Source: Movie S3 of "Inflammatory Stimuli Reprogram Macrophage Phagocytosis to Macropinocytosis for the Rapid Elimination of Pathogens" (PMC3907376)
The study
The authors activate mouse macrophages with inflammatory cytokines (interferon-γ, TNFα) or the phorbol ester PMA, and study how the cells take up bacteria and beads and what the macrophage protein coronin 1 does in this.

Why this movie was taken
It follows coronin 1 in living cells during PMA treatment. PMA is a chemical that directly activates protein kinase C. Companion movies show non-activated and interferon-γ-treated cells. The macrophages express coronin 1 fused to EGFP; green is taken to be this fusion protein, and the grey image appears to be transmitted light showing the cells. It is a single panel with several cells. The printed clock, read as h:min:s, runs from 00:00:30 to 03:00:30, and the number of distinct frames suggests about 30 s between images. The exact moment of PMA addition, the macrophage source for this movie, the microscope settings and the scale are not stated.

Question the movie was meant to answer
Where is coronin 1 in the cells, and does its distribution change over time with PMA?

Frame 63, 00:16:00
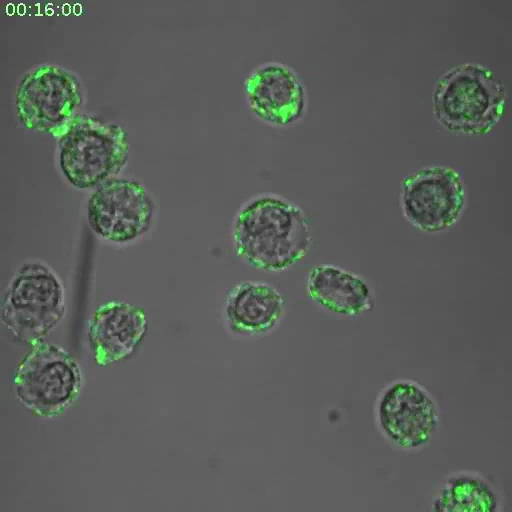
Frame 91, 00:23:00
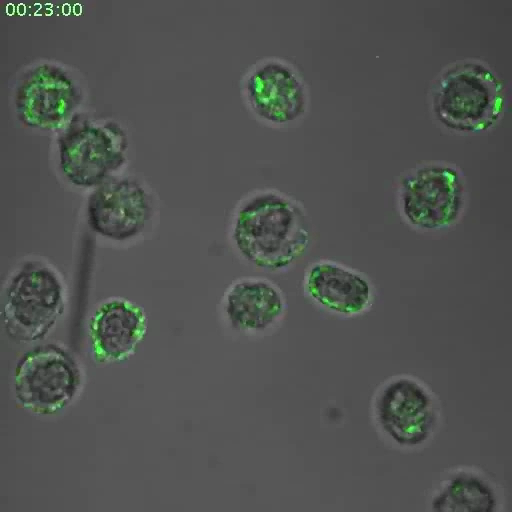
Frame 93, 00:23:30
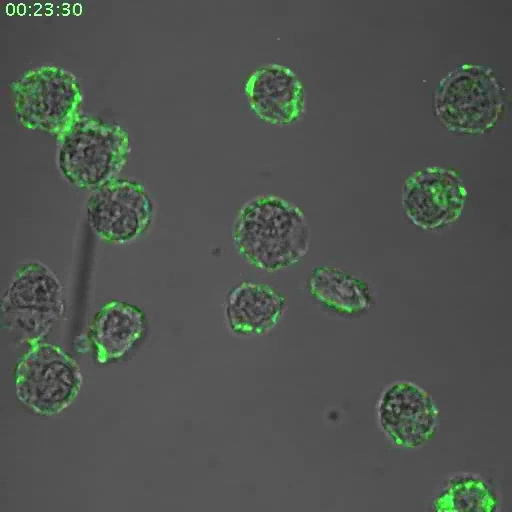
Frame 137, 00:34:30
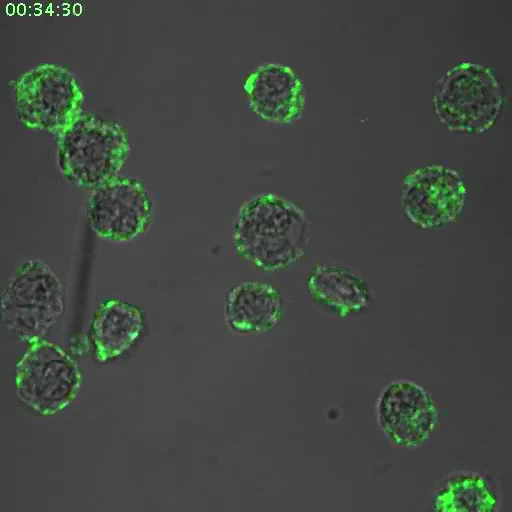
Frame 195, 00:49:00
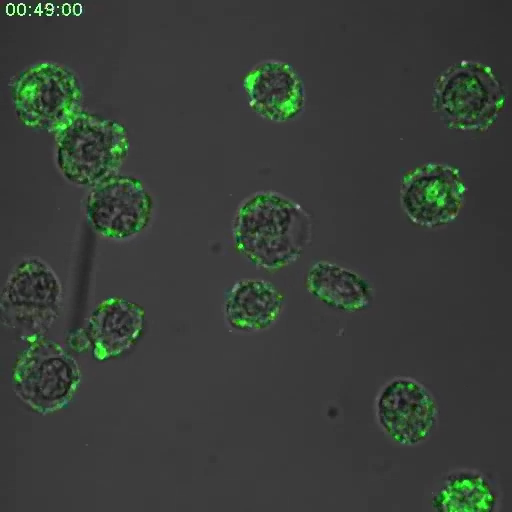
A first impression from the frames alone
Coronin 1 leaves an exclusively cortical pattern but becomes a structured internal meshwork or cluster, not a diffuse pool. Seen: interiors that start dark gain puncta, strands and clusters over tens of minutes. The signal survives the focus resets at 00:55:30 and 02:52:30, avoids outlined nuclei, and coexists with rims that become patchy. No even haze appears. Established: PKC phosphorylation is reported to convert coronin 1 trimers to monomers that move to the cytoplasm. Inference: freely diffusing monomers should look smooth, so the internal protein may sit on membranes or actin, or in assemblies. PMA-stimulated macropinocytosis or cortical folding could contribute alongside release.

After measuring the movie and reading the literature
Coronin 1 moves inward; fine speckle unproven
After PMA treatment more coronin 1 appears inside 12 of 13 macrophages relative to the edge, as the authors reported, but the fine speckle in single frames behaves largely like image noise and only 3 of 13 cells show a bright internal cluster that stays in place.

Resting macrophages hold coronin 1 at the cell cortex. The reader saw PMA-treated interiors fill with puncta, strands and clusters, and inferred that the released protein is structured, not diffuse. The tests that would settle this (membrane marker, soluble reference, z-stack, bleaching recovery) cannot be run on this movie.

The inward shift is seen. The movie drifts in focus and is reset, and the interior/rim ratio climbs between resets and falls at them. In windows where all 13 cells match their starting transmitted-light pattern (correlation 0.82-0.92), 12 of 13 still have a higher ratio; one, RT, falls. The median goes from 0.25 to 0.79 and 0.72. The interferon-gamma movie shows it clearly in 5 of 9 cells, the resting movie does not. Absolute brightness is unusable because green jumps at frame 461.

The fine texture is largely noise-like, though not proven to be only noise. At equal brightness interior pixels flicker no more than rim pixels (1.01, 0.96, 0.95); per cell 0.77-1.09. Two bright hopping puncta per cell would raise the last value to 1.20, but two dim ones would pass unseen, and slowly drifting puncta show only at longer lags and only if bright. Against pure noise, even and odd halves of 15-frame averages agree at fine scale, 0.56-0.95 in late windows. Averaging also shows a smooth nuclear-excluded component, so 'no even haze' is wrong. Rims do not become lastingly patchier.

Clusters are less general than the reader, or my first draft, said. Nine of 13 cells have a deep interior maximum in every late window, but in only 3 of 13 does one stay within 3 pixels for the last hour; in other cells maxima move, switch or lie beside the rim. The reader's step from texture to assemblies is thus only partly supported, and a dominant soluble pool remains possible.

The source paper already states the main result for PMA, citing this movie. Its fixed cells show clustered interior signal with cortex at 2 h and puncta at 4 h; those are separate evidence that my noise test does not address. It reports both membrane-dye-positive puncta and a shift to the soluble fraction, so the assemblies-versus-monomer question is already inside it. PKC as cause is the paper's evidence, not the movie's. What remains new is a focus-matched count, a warning about single frames, and stationary clusters in 3 of 13 cells. I score it low.

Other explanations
1. Focal drift onto upper or lower cortex. For: sawtooth ratio, frame 91, poorer match of frames 101-119. Against: 13 of 13 cells focus-matched to the start and 12 of 13 still higher. Probability 0.08 for all of the rise; much of the rise between refocuses is focus.
2. Soluble pool shaped by nucleus, organelles and cell thickness dominates. For: smooth average, only 3 of 13 stationary clusters, soluble fraction in paper. Against: compact maxima in 9 of 13, reproducible fine structure in averages. Probability 0.35; a form of the best explanation, not exclusive of it.
3. Real small puncta, slow, dim or stationary. For: paper's fixed-cell puncta, split-half agreement, weak power of the test for drifting puncta. Against: 5 bright hopping or drifting puncta per cell would show at lag 1 or lag 10. Probability 0.25 that such puncta carry a substantial share.
4. Compression or display creates the redistribution. Against: resting movie stays mostly dark inside after averaging. Probability 0.03.

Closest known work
PMC3907376 (opened) is nearest: same movie, stimulus and conclusion (cortex to cytoplasmic structures, reported membrane-dye-positive). Left as new: only the focus-matched count (12 of 13), the noise warning for this movie, and stationary clusters in 3 of 13 cells. PMC5874285 (opened, passages): review, coronin 1 in macrophage cytosol and cortex. PMC11997354 (opened, passages): Coro1a in PMA-stimulated neutrophils, F-actin and Rac; no cortex-to-interior imaging in passages read. PMC5353622 (opened, passages): coronin 1A near membrane with F-actin in osteoclast precursors. PMC1142424 (trimeric coronin 1): not in the open collection, not read. PMC10970242: abstract only.

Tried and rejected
Raw ratio trend: follows focal drift. Absolute intensity: step at 461. My earlier claim that stable clusters are general: a stricter count gave 3 of 13, because fixed-position maxima in c2, small, taper and weak lay by the rim mask and those in RM, RT, top and big moved or switched. My earlier claim that the fine structure is mostly not real: narrowed, because split-half averages agree and drifting puncta are poorly detected. Cluster peak/median ratios: rim spill-over. Rising rim patchiness: not found.

